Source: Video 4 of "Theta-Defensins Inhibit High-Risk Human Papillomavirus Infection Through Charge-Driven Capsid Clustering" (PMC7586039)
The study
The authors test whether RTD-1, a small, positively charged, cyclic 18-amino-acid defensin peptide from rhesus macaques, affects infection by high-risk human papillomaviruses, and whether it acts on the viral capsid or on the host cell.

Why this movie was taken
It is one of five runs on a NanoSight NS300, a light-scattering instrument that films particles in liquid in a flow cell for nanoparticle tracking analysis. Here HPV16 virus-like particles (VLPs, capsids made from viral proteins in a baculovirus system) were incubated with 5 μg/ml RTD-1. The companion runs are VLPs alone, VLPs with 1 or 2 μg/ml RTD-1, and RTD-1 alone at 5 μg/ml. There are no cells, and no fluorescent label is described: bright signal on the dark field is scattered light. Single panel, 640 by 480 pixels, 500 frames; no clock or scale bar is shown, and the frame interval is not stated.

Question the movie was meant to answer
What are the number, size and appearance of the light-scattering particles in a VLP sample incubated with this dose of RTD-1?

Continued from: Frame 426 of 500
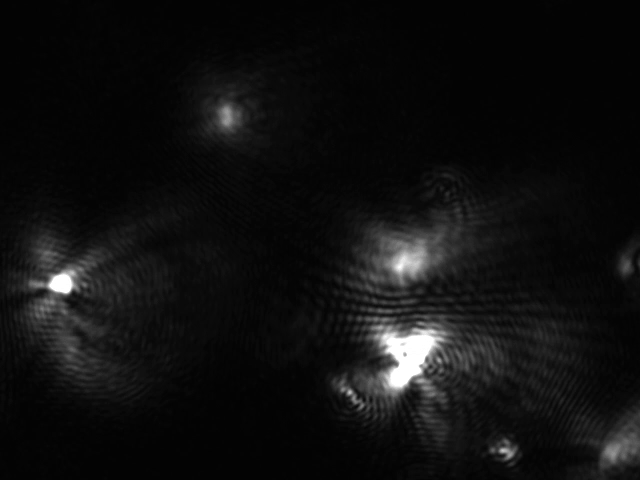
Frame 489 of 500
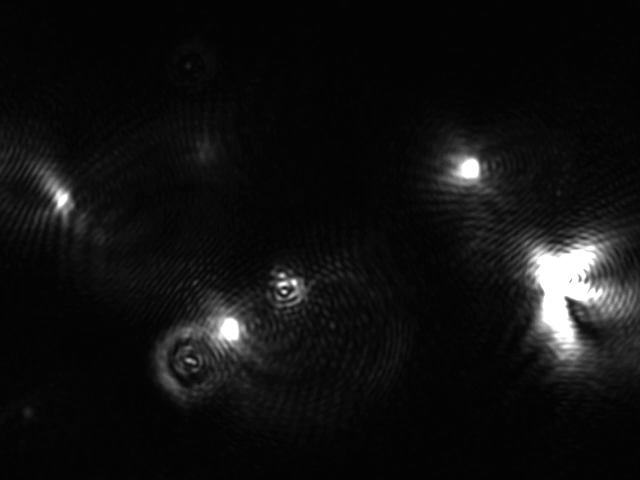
The flow is still carrying pre-formed aggregates past without any visible joining or breakup, and the second close encounter also ends as a pass. The saturated clump moves further ahead of its ringed neighbour and leaves first, shrinking to a compact spot without visible fragments. A new faint patch then enters behind another ringed body, merges with its halo and emerges ahead as a bright spot, so it has probably not bound to RTD-1-coated capsids there.

The ringed bodies, including a very dim one, move at roughly 60 to 80 per cent of the speed of the brighter, unringed ones. Speed thus follows focus more closely than brightness, strengthening the case for flow layers.

The largest clump advances steadily while its light swells from a compact spot to a huge saturated mass, shrinks and spreads again, with no visible additions. Turning or stronger light is likelier than capsid gain. No fine-point population appears in the dark liquid, so RTD-1-bridged VLPs remain probable, composition untested.

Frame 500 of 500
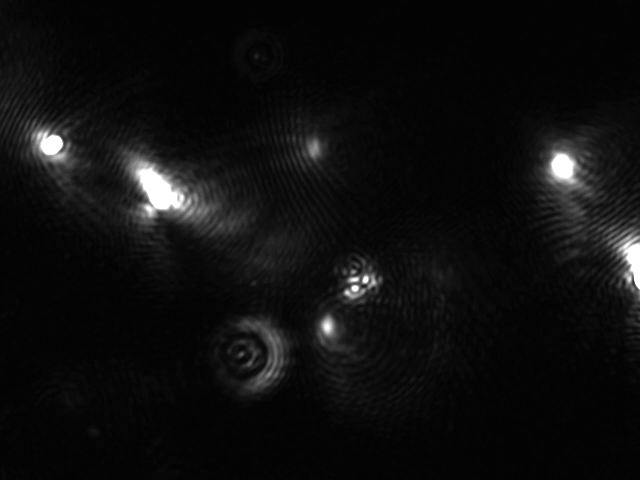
The aggregates stay intact to the end, and the last completed encounter confirms passing rather than sticking. The bright spot that emerged beside a ringed body pulls clear of it, dimming and recovering on the way, so the two have not stayed bound. It now nears the speckled ringed body, an encounter left unresolved.

The widest-ringed body is the slowest, at about three fifths of the speed of the bright bodies, while the other ringed ones move at about seven tenths. The most defocused being slowest fits flow layers, perhaps nearer a wall. The streaked clump upstream becomes a lasting saturated mass without visible additions, another body enters, and the largest clump is leaving.

Overall, this sample holds few, strong, irregular scatterers of mixed brightness and only an occasional fine point. VLPs alone show about thirty weak points in the same area of dark liquid, falling to about nine and three with 1 and 2 μg/ml RTD-1 and to fewer than one here, while RTD-1 alone is nearly empty. Aggregation of VLPs by RTD-1 before filming is therefore the best explanation, assuming similar camera settings; scattering does not prove what the clumps contain, and nothing here measures infection.

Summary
HPV16 VLPs are roughly 55 nm shells of L1 protein. RTD-1, a small cationic ring, could bridge them or weaken their repulsion, and this cell-free sample behaves like one already aggregated before filming. At frame 1 it holds a few strong scatterers, including a large saturated mass, rather than the field of weak, wandering points seen in the VLP-only run. Flow carries these bodies through intact and keeps delivering more: new ones enter by frames 19–45, a close pair by frame 174, weaker particles by frame 237, and the most crowded set by frame 300. Lobes, fans and brightness change within single frames (29–48), too fast for assembly or shedding, so irregular clumps are probably turning in the laser. Several clumps overtake others between frames 48 and 500 without a confirmed join; one encounter is unresolved at the end. Ringed, defocused bodies move at about 60–80% of the speed of bright ones late in the movie, probably reflecting flow layers. RTD-1-bridged VLPs are the likeliest identity, because RTD-1 alone is nearly empty, but composition is not measured. No clock is given, so times are frame numbers.

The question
The movie answers this partly, and the companion runs strengthen it. Number: roughly seven to nine distinguishable scatterers share the field in most frames examined (1, 33, 45, 237, 500), but arrivals are uneven and this is not a concentration. Weak, compact points are almost absent: fewer than one per equal area of dark liquid, against about thirty for VLPs alone, nine with 1 μg/ml and three with 2 μg/ml RTD-1. Size: strong, resolved lobes suggest many particles are far larger than single capsids, and saturated light covers about eight times the area it does in the VLP-only run. A weak, wandering point near frame 237 suggests smaller aggregates too, though it wanders only about a quarter as fast as typical VLP-only particles if the frame rates match. Without a scale or frame interval, absolute sizes cannot be given. Appearance: irregular, lobed or saturated bodies, ringed when defocused. The trend with dose, and the nearly empty peptide-only run, point to RTD-1 acting on the VLPs rather than to peptide clumps by themselves. This assumes similar camera settings and VLP input, each run is a single example, and the VLP-only sample already holds some strong scatterers.

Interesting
1. Clumps pass without joining (frames 48–500). Aggregation may have finished, perhaps as free peptide or capsids ran out, but different depths could mean no contact. Confidence is low. Mix two differently labelled, pre-aggregated samples, test for co-aggregation, then add fresh RTD-1 or VLPs.

2. Some clumps repeatedly show two or more lobes (frames 29–36, and a two-lobed body by frame 111). They may be joined sub-clusters, suggesting small aggregates formed first and then merged. Irregular shape is fairly likely, but sub-clusters are uncertain because interference also makes lobes. Electron microscopy across incubation times could decide, and show whether capsids remain intact.

3. Across the companion runs, weak points disappear and strong scatterers gain ground step by step with RTD-1 dose. This graded change fits progressive charge neutralisation or bridging better than an all-or-none switch, although the steepest loss comes already at 1 μg/ml. Confidence is low, since bright bodies bias detection and only three doses were filmed. Measure pelleted versus free L1 across doses and salt concentrations, with dynamic light scattering and a linear RTD-1 analogue.

